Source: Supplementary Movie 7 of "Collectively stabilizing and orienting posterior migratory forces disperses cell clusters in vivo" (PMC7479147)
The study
The authors use two-photon live imaging of Drosophila embryos to ask how primordial germ cells (PGCs), about 30-40 cells grouped in a cluster enclosed by the endoderm, separate from one another, and what the G protein coupled receptor Tre1 and actomyosin contractility do in this.

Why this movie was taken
It shows a tre1-/- mutant cluster, as the counterpart of a wild-type movie, before the endoderm undergoes its epithelial-to-mesenchymal transition. Both panels show the same single Z plane. Left, grey: lifeact-tdTomato, an F-actin marker driven by the nanos promoter to mark PGCs. Right, dark-to-bright orange pseudocolour: GFP-tagged myosin II regulatory light chain under its own regulation, also present in surrounding tissue; brighter means more signal. The cyan line is not explained in the caption but appears to outline the PGC cluster. The printed clock runs from 0 to 18 min over 10 frames (about 2 min apart if evenly spaced). No scale bar is visible in the frames seen.

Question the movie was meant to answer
How is myosin II distributed within a tre1 mutant PGC cluster, and does that distribution change over time?

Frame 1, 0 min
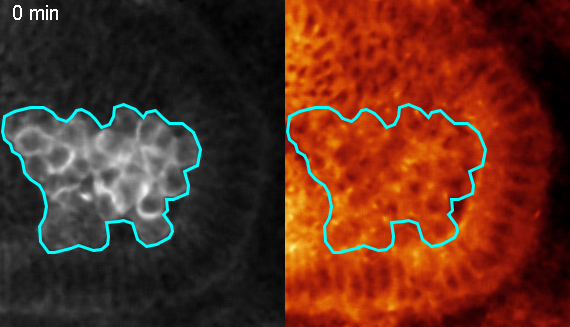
The primordial germ cells sit as a tight cluster in the pocket formed by the endoderm, which is still a columnar epithelium: its myosin signal outlines elongated cells arranged side by side around the cluster. Earlier work showed that wild-type germ cells use Tre1, a G protein coupled receptor, to polarize radially, with fronts facing outward and tails meeting in the centre, where rear proteins such as RhoGEF2 and myosin II gather (PMC9473612). Myosin II pulling on cortical actin could then supply the force that separates the tails. These cells lack Tre1, so the movie probes whether myosin still takes up an organized position in the cluster.

At the start, the germ cells remain packed and mostly rounded, each bounded by a lifeact-marked actin cortex. That cortex is uneven: a few cells carry strong arcs on one side, but the arcs do not share an obvious direction, so individual cortices may be asymmetric without coordination across the group. Myosin regulatory light chain is diffuse and patchy, with small brighter spots scattered through the cluster and no concentration at its core or rim. Because endoderm and germ cells both carry this reporter, signal at the cluster edge cannot be assigned to germ cells alone. The cluster does not fill its pocket: a small myosin-poor, lifeact-poor gap separates some cells from the endodermal curve, and a deep recess divides two lobes at the lower edge. A single frame cannot show whether the pattern persists.

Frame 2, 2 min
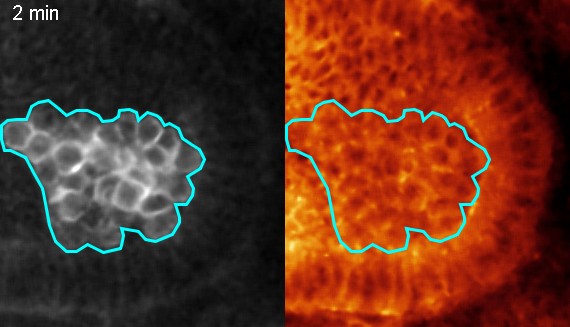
The mutant germ cells stay packed together while their actin cortices rearrange within two minutes. The strong crescent around one cell near the endoderm has given way to a thinner, more even outline, although an actin-rich corner on that cell's interior side stays bright. The brightest lifeact signal is now a short streak where two cells meet on the other side of the cluster. Several interior cells look polygonal, with shared actin-rich borders, as expected of cells pressed together in a confined pocket. Some cortical enrichments therefore turn over quickly while others hold, so fast exchange and short-lived stability coexist. Other work reports that tre1 mutant germ cells keep moving and turning inside the cluster (PMC9473612), which could shift an arc as readily as its disassembly could; cells shifting through the single plane could also swap which cortices are seen.

Myosin now traces faint borders around many germ cells, forming a loose mesh with scattered brighter spots and still no central focus. The endoderm has brightened too, so this is not evidence of germ-cell-specific recruitment. The small gap beside the endoderm has closed, so the germ cells there again lie against it. So far, the pattern fits cells that have cortical myosin but, without Tre1, probably lack a shared cue to gather it at the core.

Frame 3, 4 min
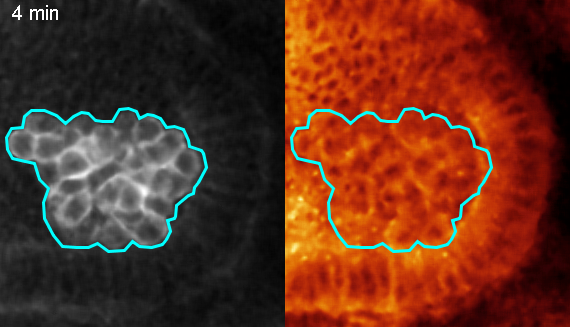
The mutant germ cells keep deforming against one another without separating. The cell beneath the earlier actin streak keeps its neighbours, but the short focus has spread into a longer, thinner band along the same contact. Next to it, an elongated profile now lies between two groups of rounder cells, probably a germ cell squeezed by its neighbours or newly brought into the plane. The actin-rich corner where several cells meet on the endoderm-facing side of the interior has stayed bright since the start, about four minutes, so some cortical enrichments last well beyond one interval. These sites still share no common orientation and do not converge on the centre.

Myosin remains a faint, patchy mesh along cell borders, with no sustained focus at the core. Local actin remodelling therefore continues without Tre1, while myosin shows no matching cluster-wide organization. Germ cells now occupy the recess that divided the two lobes at the lower edge, and the margin remains close to the endodermal curve. The cluster has become more compact in outline while its cells stay packed, consistent with local rearrangement rather than dispersal.

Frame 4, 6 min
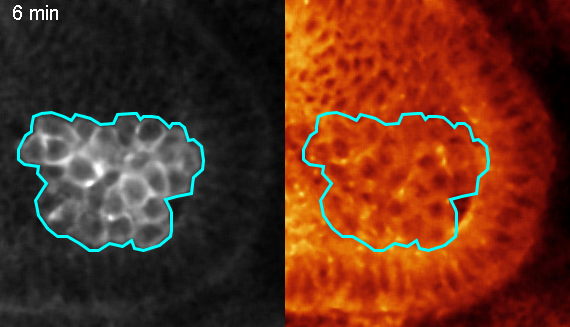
The mutant germ cells keep remodelling their cortices locally, and the actin band noted at 4 min has probably condensed: what looks like the same round cell now carries two compact lifeact patches on its interior-facing side. The elongated profile beside it has shrunk to a small one, as if that cell rounded up or slid out of the plane. The actin-rich corner present since the start is weaker but still visible, so it fades gradually where other foci come and go within one interval. New foci elsewhere lie at unrelated positions, some near the cluster's edge.

Myosin forms a few short streaks and spots along contacts, the strongest just inside the endoderm-facing side, but they are scattered and do not clearly coincide with the brightest actin patches. Actin enrichment thus need not mean strong local contractility.

The gap at the endoderm-facing edge has reopened as a notch, poor in both myosin and lifeact and bordered by a bright endodermal strip. A germ cell may have shifted or left the plane there; the cluster's opposite end has also drawn inward. The rest remain packed, so this is not clear separation.

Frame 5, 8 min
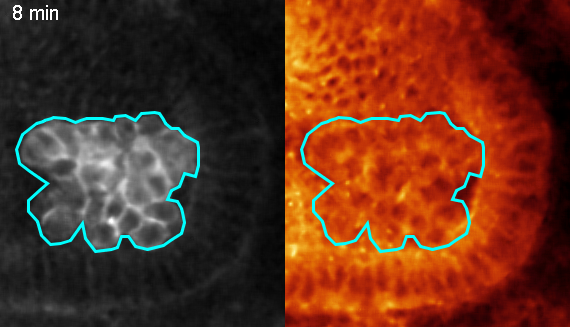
The mutant germ cells continue to change shape while holding together. The two compact actin patches beside the round interior cell have dispersed, and broad lifeact haze with short streaks now fills that region, probably from remodelling or from cortices lying obliquely in the plane. In contrast, a bright actin focus where cells meet near the lower edge persists, so some contacts stay enriched for at least two minutes.

A short myosin streak also persists near the middle, now roughly beside a lifeact streak, while one nearer the endoderm has faded. A second streak of similar strength runs along an actin-rich border on the other side of the centre. This qualifies my remark that the two signals do not clearly coincide: actomyosin may be engaged locally at these contacts, but they lie apart and make no cluster-wide focus, and the rest of the myosin remains patchy.

The endoderm-facing notch remains, and indentations deepen or appear elsewhere as edge cells bulge. Their inner contacts persist, so this looks like loosening or rearrangement at the edge, without clear separation.

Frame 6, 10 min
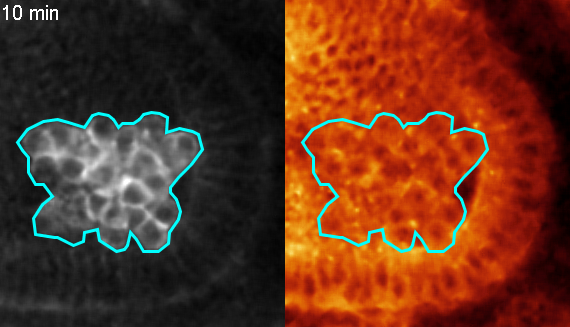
Actin and myosin now meet at several separate germ cell cortices. One cell just off the cluster's centre has the most complete example: the lifeact streak on its inner side at 8 min has probably become the bright corner and arch now bounding it, and myosin traces a similar thin arch, roughly where its short streak lay. Two contacts farther from the endodermal curve also pair bright lifeact with a myosin patch at least as strong as that arch. This strengthens the case for local actomyosin engagement, although sharper outlines suggest some cells also moved further into the plane. The sites face different ways, and myosin at the core is no stronger than at the rim, so this looks like local cortical tension in several cells, not a coordinated accumulation of tails.

The lower actin focus has weakened, but probably persists at the same cell's corner, now beside a small bright myosin spot. Elsewhere myosin remains a patchy mesh.

Rounded cells bulge more distinctly from the edge, and the myosin-poor gap beside the endoderm has nearly doubled in area, suggesting that some germ cells are losing close apposition to it. They still share actin-rich contacts inward: the margin loosens while the group holds together.

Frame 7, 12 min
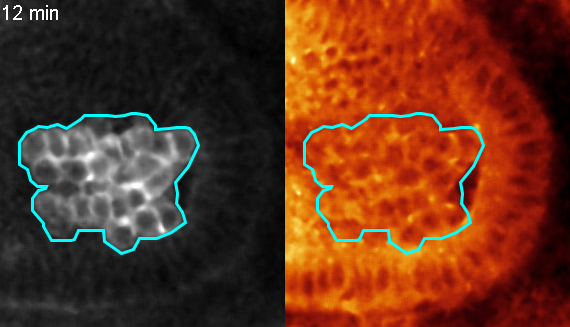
The mutant germ cells reshuffle their contacts again without separating. The cell singled out at 10 min has lost its actin arch: lifeact now forms a straight bar along one contact and a spot at a neighbouring corner, while its thin myosin arch is no longer distinct. That engagement along the whole arch was therefore probably brief, or the cell shifted in the plane.

Compact actin foci now mark several cell corners, including the lower one, which has brightened again, and a streak at the endoderm-facing edge. Small myosin spots sit on several of these foci: the lower corner, the spot at the end of the bar and one well inside the cluster. The bar itself and the edge streak have no comparable myosin. Without Tre1, actomyosin can thus still concentrate at single corners, perhaps where several cortices pull on one another, but these points are dispersed and myosin does not build up across the core.

Formerly hazy regions resolve into rows of closely apposed cells, probably through movement into focus. Several edge bulges have flattened or left the plane, although the outline also encloses a dark gap there. The myosin-poor gap beside the endoderm persists, slightly smaller, so the marginal loosening suggested at 10 min looks at least partly reversible.

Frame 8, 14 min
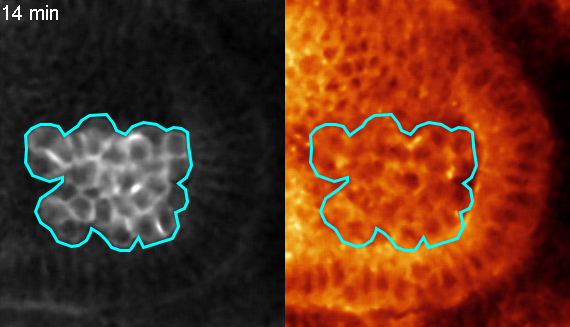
The mutant germ cells again redistribute cortical actin between contacts, and myosin now forms its strongest local patches without gathering at the core. The central actin bar has probably shortened into a compact spot, several corner foci, including the lower one, have faded, and a new streak marks a contact between two edge cells on the side away from the endodermal curve. The streak near the endoderm persists, so individual contacts turn over at different rates.

Myosin lies on a new actin arc of one edge cell and beside the new actin streak between the two other edge cells, suggesting local contractility at both, whereas the central actin spot has no obvious myosin partner. Another strong myosin spot falls on a lifeact-rich junction about one cell in from the endoderm, so it probably belongs to germ cells; spots right at the outline could belong to either tissue. This supports local, uncoordinated actomyosin activity, probably reflecting the missing Tre1 cue.

The margin becomes more scalloped and one cleft deepens, but a germ cell, recognizable by its lifeact and unusually poor in myosin, now occupies most of the former gap beside the endoderm. That supports reversible edge rearrangement; the cells remain joined inward.

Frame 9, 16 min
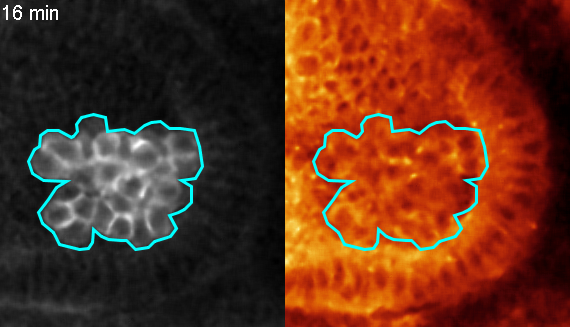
The mutant germ cells move their strongest myosin patches again, with several short streaks now on interior borders just off-centre. Most of the strong patches near the margin and endoderm at 14 min have faded or weakened. Some new streaks lie on actin-rich borders, including the rim of a round interior cell, suggesting brief local contractility. They are separate, and myosin across the core as a whole is no higher than at the rim, so they do not amount to a shared core of tails.

Actin also redistributes: the central spot has probably become a short streak beside that round cell, still with little myosin, and the edge-cell streak has largely faded. The arc on another edge cell persists and keeps a smaller myosin patch at its inner end, so this one cortex has stayed enriched in both for about two minutes. Actomyosin sites therefore differ in lifetime as well as position. Lower cells show sharper polygonal cortices, partly perhaps from movement into focus.

The cluster extends toward the endodermal curve, where a cleft deepens while another notch smooths out. Inner contacts persist, again indicating rearrangement rather than separation.

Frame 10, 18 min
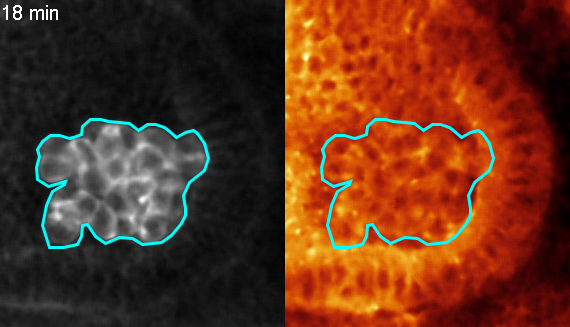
The mutant germ cells end the movie without gathering myosin at the core. Most of the interior streaks at 16 min have faded, so they were probably another local fluctuation. The clearest remaining patch lies beside the edge cell whose arc carried myosin at 14 and 16 min, so one off-centre actomyosin site has probably lasted about four minutes. Across 18 minutes, myosin never establishes a lasting central focus, as expected if Tre1 normally supplies the cue that aligns the cells' tails.

Their actin cortices remain active. The arc on that edge cell has probably spread into a longer, thinner arch, while the bright focus beside the round interior cell persists in more compact form, with no myosin enrichment. New actin patches mark other edge contacts. Near one pair, small myosin spots may indicate local contractility, though endoderm could contribute there.

The cleft facing the endodermal curve has become a shallow indentation, while those on other sides remain. The cells still meet inward: their margin rearranges reversibly, but the cluster does not separate. This single plane, sampled every two minutes, could miss brief pulses or foci at other depths.

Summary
Primordial germ cells lie packed in a pocket of columnar endoderm. Earlier work indicates that wild-type cells use Tre1 to polarize radially, placing their tails and myosin II at the cluster's centre (PMC9473612), where contractility could help separate them. These mutant cells lack Tre1 but remain active. At 0 min, their actin cortices carry strong arcs with no shared direction. Actin foci differ in lifetime: many are gone within one interval, but a multicellular corner lasts from 0 to 6 min, and a focus near the centre probably persists, moving and changing shape, from 10 to 18 min. Myosin forms a faint mesh with local sites, including an arch at 10 min, spots on several actin-rich corners at 12 min, and a patch on one edge cell's arc from 14 to about 18 min. A gap beside the endoderm is present at 0, closed at 2 to 4, open again from 6, largest at 10 and filled by a germ cell at 14 min. The cells change shape and rearrange at the margin, but the cluster does not visibly disperse.

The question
Myosin II is distributed as a weak, patchy mesh along germ cell borders, with scattered spots and no central accumulation: its mean displayed signal at the core stays within about 6% of the cluster average throughout. The details change within minutes, but the lack of cluster-wide order does not. In the companion wild-type movie, the same measure puts the core 1.2 to 1.5 times above average for 18 minutes, and actin and myosin patterns change much less between frames. Those are single clusters with separate display scaling, so the contrast is strong but not a statistical test. The movie answers the question for this plane; endoderm shares the reporter and other depths are unseen. Loss of order need not mean that each cell lacks a front and tail: tre1 mutant cells reportedly move and turn within the cluster, scattering rear proteins (PMC9473612), and the fast reshuffling here fits that.

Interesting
First, actin and myosin foci are only loosely coupled. Some coincide, as at the 12 min corners and the edge-cell arc from 14 min, but the central actin focus has little myosin from 14 to 18 min, and on average the brightest actin foci carry only slightly more myosin than ordinary borders. Unmatched foci could be branched-actin or adhesion sites rather than contractile ones. I am moderately confident of the mismatch, less of its meaning. Germ-cell-only myosin with Arp2/3, formin and E-cadherin markers would test this.

Second, the gap beside the endoderm closes, reopens and is filled again, so germ cell–endoderm apposition may be reversible without Tre1. The change is clear, but vertical movement could explain it. Fast volumetric imaging with membrane markers in both tissues, compared with wild type, could distinguish these.

Third, the outlined cluster loses about 16% of its area and 13% of its length between 0 and 18 min, mainly because its end away from the endodermal curve draws inward while the endoderm barely moves. This could reflect compaction, pressure from surrounding tissue or cells leaving the plane; confidence in the cause is low. Three-dimensional tracking of cell number and volume, followed by laser cuts in the endoderm, would separate these possibilities.

